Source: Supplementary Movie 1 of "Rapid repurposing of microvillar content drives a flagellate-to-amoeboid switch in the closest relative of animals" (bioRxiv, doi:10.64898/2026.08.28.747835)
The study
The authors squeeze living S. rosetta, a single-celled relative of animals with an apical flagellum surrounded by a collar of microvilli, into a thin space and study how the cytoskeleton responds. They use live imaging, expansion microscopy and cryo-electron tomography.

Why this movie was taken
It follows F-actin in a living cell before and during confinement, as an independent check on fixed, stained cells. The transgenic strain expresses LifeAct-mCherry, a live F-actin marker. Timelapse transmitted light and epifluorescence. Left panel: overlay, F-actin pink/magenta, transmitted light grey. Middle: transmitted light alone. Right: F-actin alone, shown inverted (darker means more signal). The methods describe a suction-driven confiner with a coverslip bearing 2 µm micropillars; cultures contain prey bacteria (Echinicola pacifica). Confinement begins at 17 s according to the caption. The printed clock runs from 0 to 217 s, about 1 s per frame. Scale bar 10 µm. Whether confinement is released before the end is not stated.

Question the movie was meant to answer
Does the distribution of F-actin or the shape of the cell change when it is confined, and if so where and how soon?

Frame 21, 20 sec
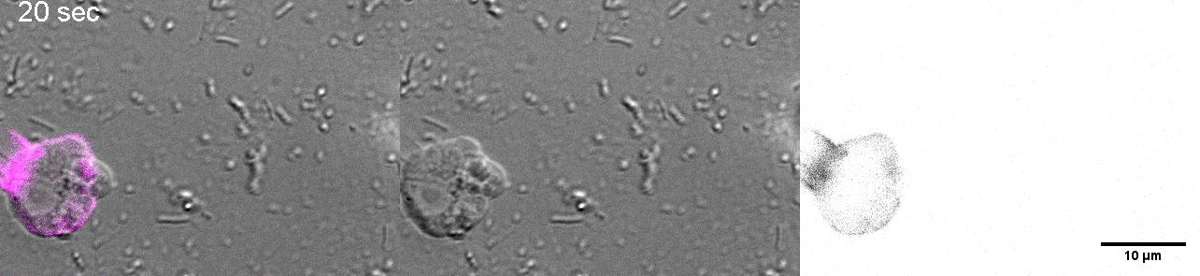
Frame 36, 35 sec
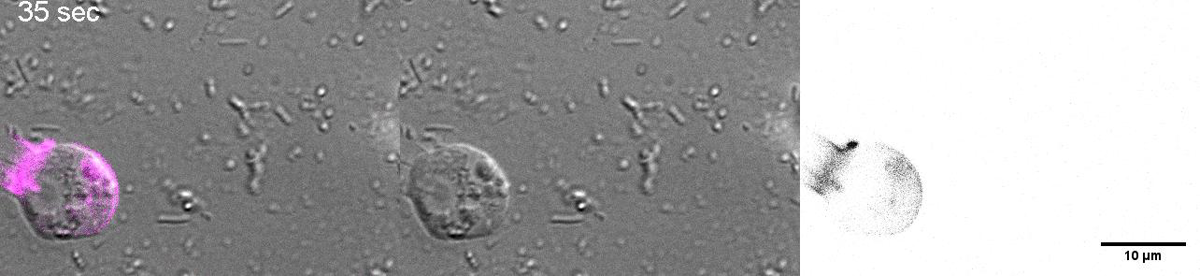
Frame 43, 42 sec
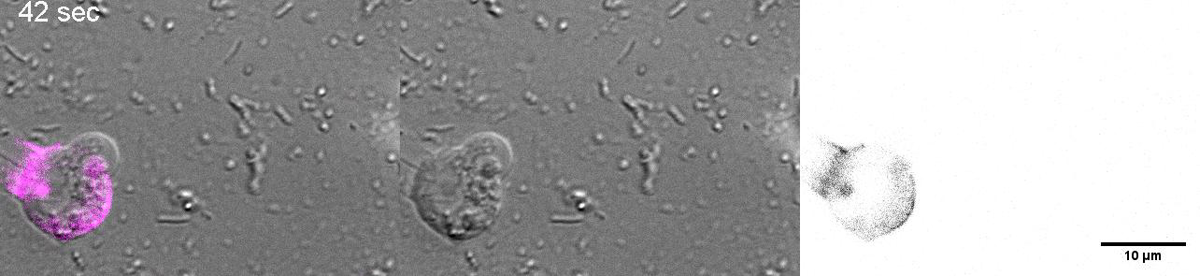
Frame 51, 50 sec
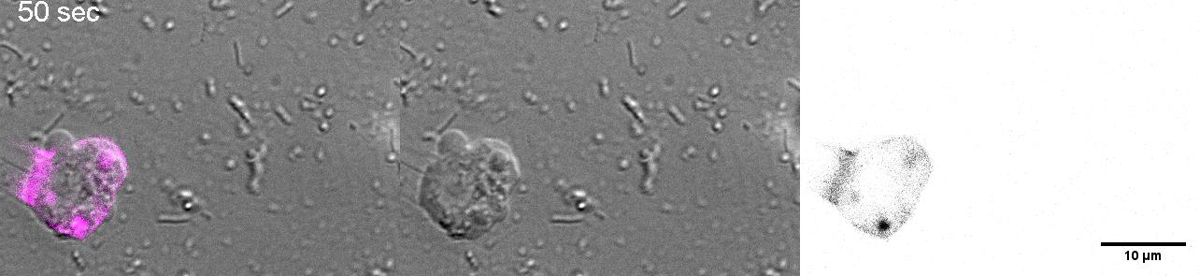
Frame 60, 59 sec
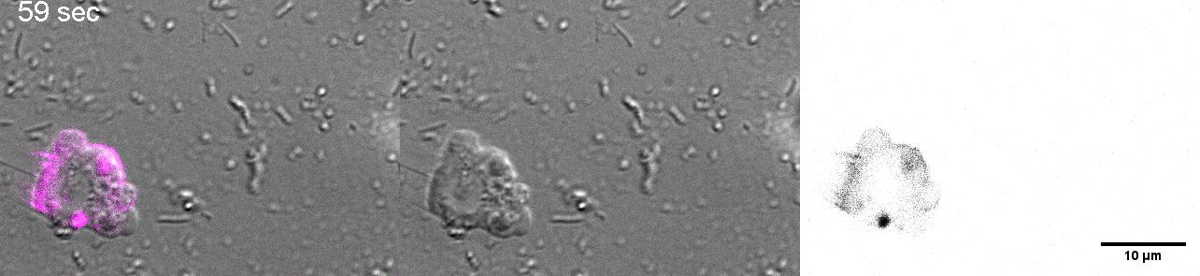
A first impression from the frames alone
The collar loses its F-actin over about 100 s while cortex is repeatedly rebuilt. Seen: the collar side falls from about half of the reporter at 20-28 s to about a tenth near 130 s by the notes' measurement, with little change in total signal, while rims form around successive blebs. Inference: microvillar actin may be recycled into cortex, so a feeding organelle could act as an actin store. Direct transfer, disassembly followed by new polymerization, or retraction of the collar out of the focal plane are not separated.

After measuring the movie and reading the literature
Collar actin fades as squeezed cell builds cortex
When this single-celled relative of animals is squeezed, the actin marker in its feeding collar fades over one to two minutes while actin rims appear around the cell edge, which is what the authors themselves report.

A choanoflagellate holds most of its F-actin in the collar of microvilli. What could not be tested comes first: no movie opened here traces actin molecules, and there is no long unconfined LifeAct control. The authors' own tracing failed because tagged actin did not enter microvilli.

Seen: after squeezing, a rim is visible by frame 21 while the collar is still bright. The collar band then thins and later signal lies along the apical edge; blebs acquire rims. In a box following that edge, the apical share falls from 0.60 to 0.12 by frames 125-134, robust to box choice.

Against the reading as written: the cell slides right, and a fixed box drops to 0.10 by frames 55-64, exaggerating speed. The 0.12 is a trough; the share returns to 0.37-0.39 at frames 151-190. The box measures an apical sector, not microvilli alone, and the collar is clipped at first. Steady total signal does not prove conserved actin, since intensity percentiles are suspiciously constant. Some red foci could be autofluorescent vacuoles, as in Fig. S4.

Repeat: collar loss occurs in 3 of 3 confined cells and 1 of 1 ionomycin-treated cell, but unequally. Movie 2's right cell falls 0.69 to 0.30. Its left cell falls only 0.77 to 0.54 and returns to 0.72, though signal outside its body edge drops 0.51 to 0.15. In Movie 6 the collar side falls from about 0.42-0.53 to 0.09 within about 8 s of ionomycin. 

Explanation: retracting microvilli supply material to body and cortex. That is the paper's title claim, backed by the LifeAct ratio, ERM1 and membrane relocation, and ablation (Fig. 3), filaments running from microvilli into the new cortex (Fig. S3B) and bundles inside transitional cells (Fig. 5). Depolymerisation with new assembly remains a possible contributor. Bleb rims and slow microvillar resorption were published in 2021 (PMC7895527).

What is left is the single-cell time course and late return of apical signal, clear in 2 of 3 cells. The idea that the first rim precedes collar loss rests on one clipped cell, and the paper already shows cortex coexisting with microvilli. Verdict: a real fall, with its size and finality overstated, and already the paper's central result. Low interest.

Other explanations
Depolymerisation then new polymerisation from collar monomer or a body pool: about 35% as a substantial contributor (overlaps the main account). For: bundling falls from microvilli to amoeboid cortex (Fig. 5H), and kikGR-actin shows a body pool exists. Against it as sole route: continuous filaments in Fig. S3B.
Focus or clipping as main cause: about 10%. For: clipping at the start, which would however understate early collar signal. Against: stable sharpness and total; no z-stack, so not excluded.
Drift out of a fixed box: proven to exaggerate speed in the main cell and Movie 2 left cell, but loss remains with tracking.
Bleaching or display rescaling: about 5% for the share change. Intensity percentiles are strikingly constant and no correction is described in passages read, so steady total does not prove conserved actin.
Light damage: about 3%; no direct control, but ionomycin timing argues against it.

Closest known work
Nearest is the source preprint 10.64898/2026.08.28.747835 (opened): same phenomenon and same inference, with stronger tests. Left as new: only the per-second share curve and its late rebound, in 2 of 3 confined cells clearly. PMC7895527 (opened in passages): same species and confinement; microvilli persist at first and are resorbed over minutes; LifeAct-free blebs are re-invaded by F-actin before retracting; cytoplasmic foci. Differs in placing a cortex already in flagellates; no collar-source claim in passages read. PMC10018140 (not opened, search abstract only): Salmonella-induced brush-border loss with actin remodelling. PMC4012994 (not opened, abstract only): collar in prey capture.

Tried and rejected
Fixed collar box: rejected for main cell and Movie 2 left cell, drift. Masking foci early: also removes dense collar (0.60 becomes 0.23). Signal beyond the DIC edge in the main movie as pure microvilli: only 0.01-0.03, because channels are offset and the edge is interpolated. Debris in Movie 2 as a bleaching standard: too weak, 1.6-2.4 units. Exact duplicate frames: none. In Movie 2 left cell the tracked box covers most of the small body, so it is a weak test of collar loss.

